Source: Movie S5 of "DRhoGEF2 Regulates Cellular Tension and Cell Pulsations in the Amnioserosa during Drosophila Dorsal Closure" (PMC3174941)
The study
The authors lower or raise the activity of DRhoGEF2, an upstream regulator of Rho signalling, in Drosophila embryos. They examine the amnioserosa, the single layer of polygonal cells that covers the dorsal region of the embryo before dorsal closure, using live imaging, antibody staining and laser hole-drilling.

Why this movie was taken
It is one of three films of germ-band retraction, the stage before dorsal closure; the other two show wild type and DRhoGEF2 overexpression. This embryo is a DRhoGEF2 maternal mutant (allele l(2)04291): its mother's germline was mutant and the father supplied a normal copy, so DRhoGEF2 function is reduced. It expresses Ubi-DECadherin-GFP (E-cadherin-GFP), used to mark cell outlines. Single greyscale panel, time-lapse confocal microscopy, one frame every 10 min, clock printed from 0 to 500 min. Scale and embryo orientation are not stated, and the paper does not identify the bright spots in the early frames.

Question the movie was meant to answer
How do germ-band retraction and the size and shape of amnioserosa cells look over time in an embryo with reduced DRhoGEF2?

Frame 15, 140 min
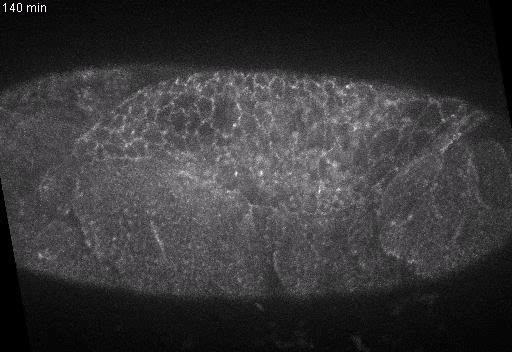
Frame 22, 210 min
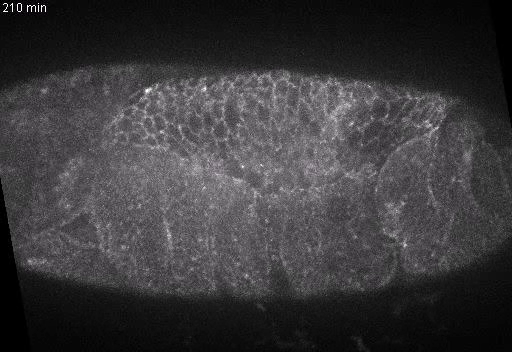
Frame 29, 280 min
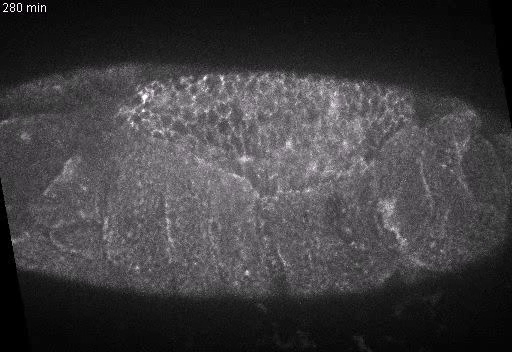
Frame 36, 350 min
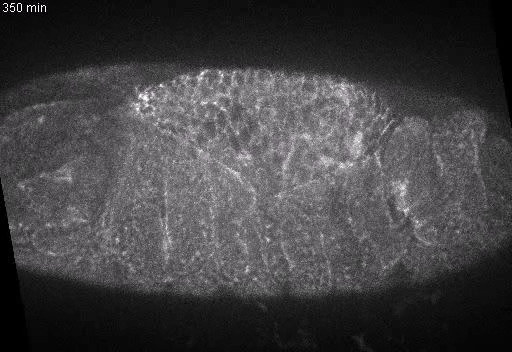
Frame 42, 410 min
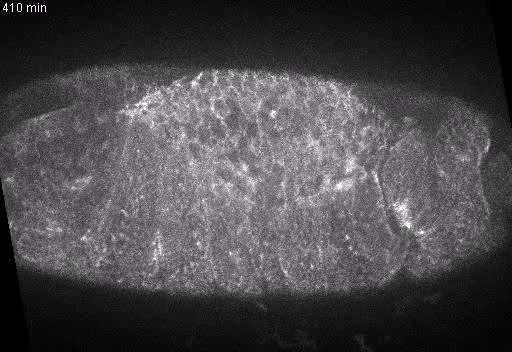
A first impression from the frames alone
The tail-side tip of the amnioserosa lengthens, then snaps back quickly beside a dark pocket. Seen: the tip does not shorten while the tail settles. It reaches slightly further tailward between about 220 and 240 min, then withdraws by roughly a fifth of the embryo's width by 270 min and barely moves afterwards. A dark crescent lies between the tip and the rounded tail lobe at about 220 to 250 min, before the withdrawal is complete. Smooth epidermis with a notched lobe then occupies the place. This is among the fastest tissue movements in an otherwise slow embryo. Inference: stretched cells at the tip may lose or remodel their attachment to the tail epidermis and recoil, or cells may rapidly be tucked under it. Weak Rho-driven tension could let them over-stretch first. The tail lobes folding over the tip would look similar.

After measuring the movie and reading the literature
Amnioserosa tail tip stalls, then withdraws quickly
In one fly embryo with reduced DRhoGEF2, the tail end of a thin tissue on the embryo's back was drawing forward, briefly crept back toward the tail, then shortened by about a quarter in 30 minutes while the neighbouring tail moved the same way, so a torn attachment is not the simplest reading.

Three limits come first. There is one mutant retraction movie, the two comparison movies are filmed from above, and the images are depth projections. A detachment, or an effect of DRhoGEF2, therefore cannot be established.

The amnioserosa is a thin sheet of cells on the back of the fly embryo. As the germ band retracts, its tail-side end is drawn to a point. The first reader saw this point lengthen and snap back.

The movement is there. From 190 to 220 min, 35 of 35 tip patches that pass a back-check move forward. From 220 to 240 min, 30 of 30 move tailward, by about 10 px. From 240 to 280 min, 9 of 10 move forward, by about 35 px. Only 10 of 35 patches pass in that last step, so the withdrawal rests on a minority of trackable tissue plus the outline. The posterior sheet lengthened about 4 and 6%, paused, then shortened 11, 11 and 6% in successive 10-min intervals, while adjoining tail tissue showed no strain. Drift is excluded. Unmoved cells beneath a folding lobe are unlikely, but loss or tucking of some tip cells is not ruled out.

The snap reading needs narrowing. The sheet was already shortening, and at 240 min it was no longer than at 190 min (105 against 110 px), so over-stretching is not shown. Continuing the earlier trend would have carried the tip to x = 394-401, beyond the 412 it reached, so the burst made up lost ground. During withdrawal 80 of 85 and then 73 of 75 tail patches also moved forward, whereas a freed tail should stay or fall back. Much of the outline's advance was a strip on the curved horizon of a side view.

Against my reading: the two 11% intervals are the largest of those measured, they follow real lengthening, a 7% shortening just before it may make this two pulses rather than a pause, and a rigid tail shift suits twisting too.

Wild type shortens there by 3 to 11% per interval without a visible pause, but its key transition could not be tracked; overexpression mostly lengthens. Figure 3 shows the point moving forward in wild type and mutant, so withdrawal itself looks ordinary.

The source passages read do not mention the event. A review describes amnioserosa cells bridging and pulling on the tail. I favour ordinary end-of-retraction shortening, interrupted and then completed while coupled to the tail (about 45%), over a geometric effect of tail twisting (22%), release of an overlying bridge (18%) or tucking (12%). What is left as new is an uneven pace in one embryo.

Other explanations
(a) Geometry: in a side view the tip is where the tissue edge crosses the curved horizon, so a twist of the tail exaggerates advance and retreat. FOR: the outline advanced about 29 px but cells about 10-12; the tail moves forward and dorsally as a rigid block. AGAINST: the amnioserosa shortens 11% per interval where tail tissue shows 0%, though it lies nearer the horizon, where foreshortening is greater. Main cause about 22%. (b) Release of cells overlying the tail (the known dorsal bridge), with recoil. FOR: the edge crept over a nearly still lobe, and the tip then moved about 30 px more than the lobe over f25-29. AGAINST: tail patches move with the tip (80 of 85, 73 of 75), where a freed tail should stay or fall back; it drifts back only later (lobe 472 to 488, f29-37). About 18%. (c) Rapid tucking or loss of tip cells. FOR: 25 of 35 tip patches cannot be followed. AGAINST: some can, and blurring by fast motion at 10-min sampling would do the same. About 12%. (d) A tail lobe folding over unmoved cells: against the trackable patches, about 3%. (e) Drift or splice: excluded.

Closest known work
Nearest opened: PMC9574642 (review). Same: amnioserosa cells fold over the end of the germ band as a 'dorsal bridge', contact it with lamellipodia, and lateral cells pull on it. Differs: the passages read say nothing of how the bridge leaves the tail, or of a pause and burst. Left as new: only the uneven pace in one mutant embryo. PMC3174941 (source, opened): low tension in the same mutant, no account of this event. PMC3310051 (opened by keyword): applied force stalls germ-band movements; no tip event in those passages. PMC9148979: abstract opening only. The primary dorsal-bridge study did not come up in 9 searches, so absence from print is weakly tested.

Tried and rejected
Edge detector for the tip: locked onto lobes or inner cells in many frames; used only where pictures agree. Flow statistics in S4 and S6: many early matches at the search limit, so peak speeds are unused. S4 posterior strain at f19-24: intervals too wide. Fixed-band kymographs of S4 and S6: sudden losses are the lateral edge leaving the band. Single tip track after f33: jumps between patches. Some earlier tracks inside the amnioserosa (starts at x = 370 and 420) failed the back-check from f25. Over-stretching beyond earlier length: rejected (105 px at f25 against 110 at f20). Rigid rotation of the whole tail end as sole cause: disfavoured by zero tail strain, not excluded.

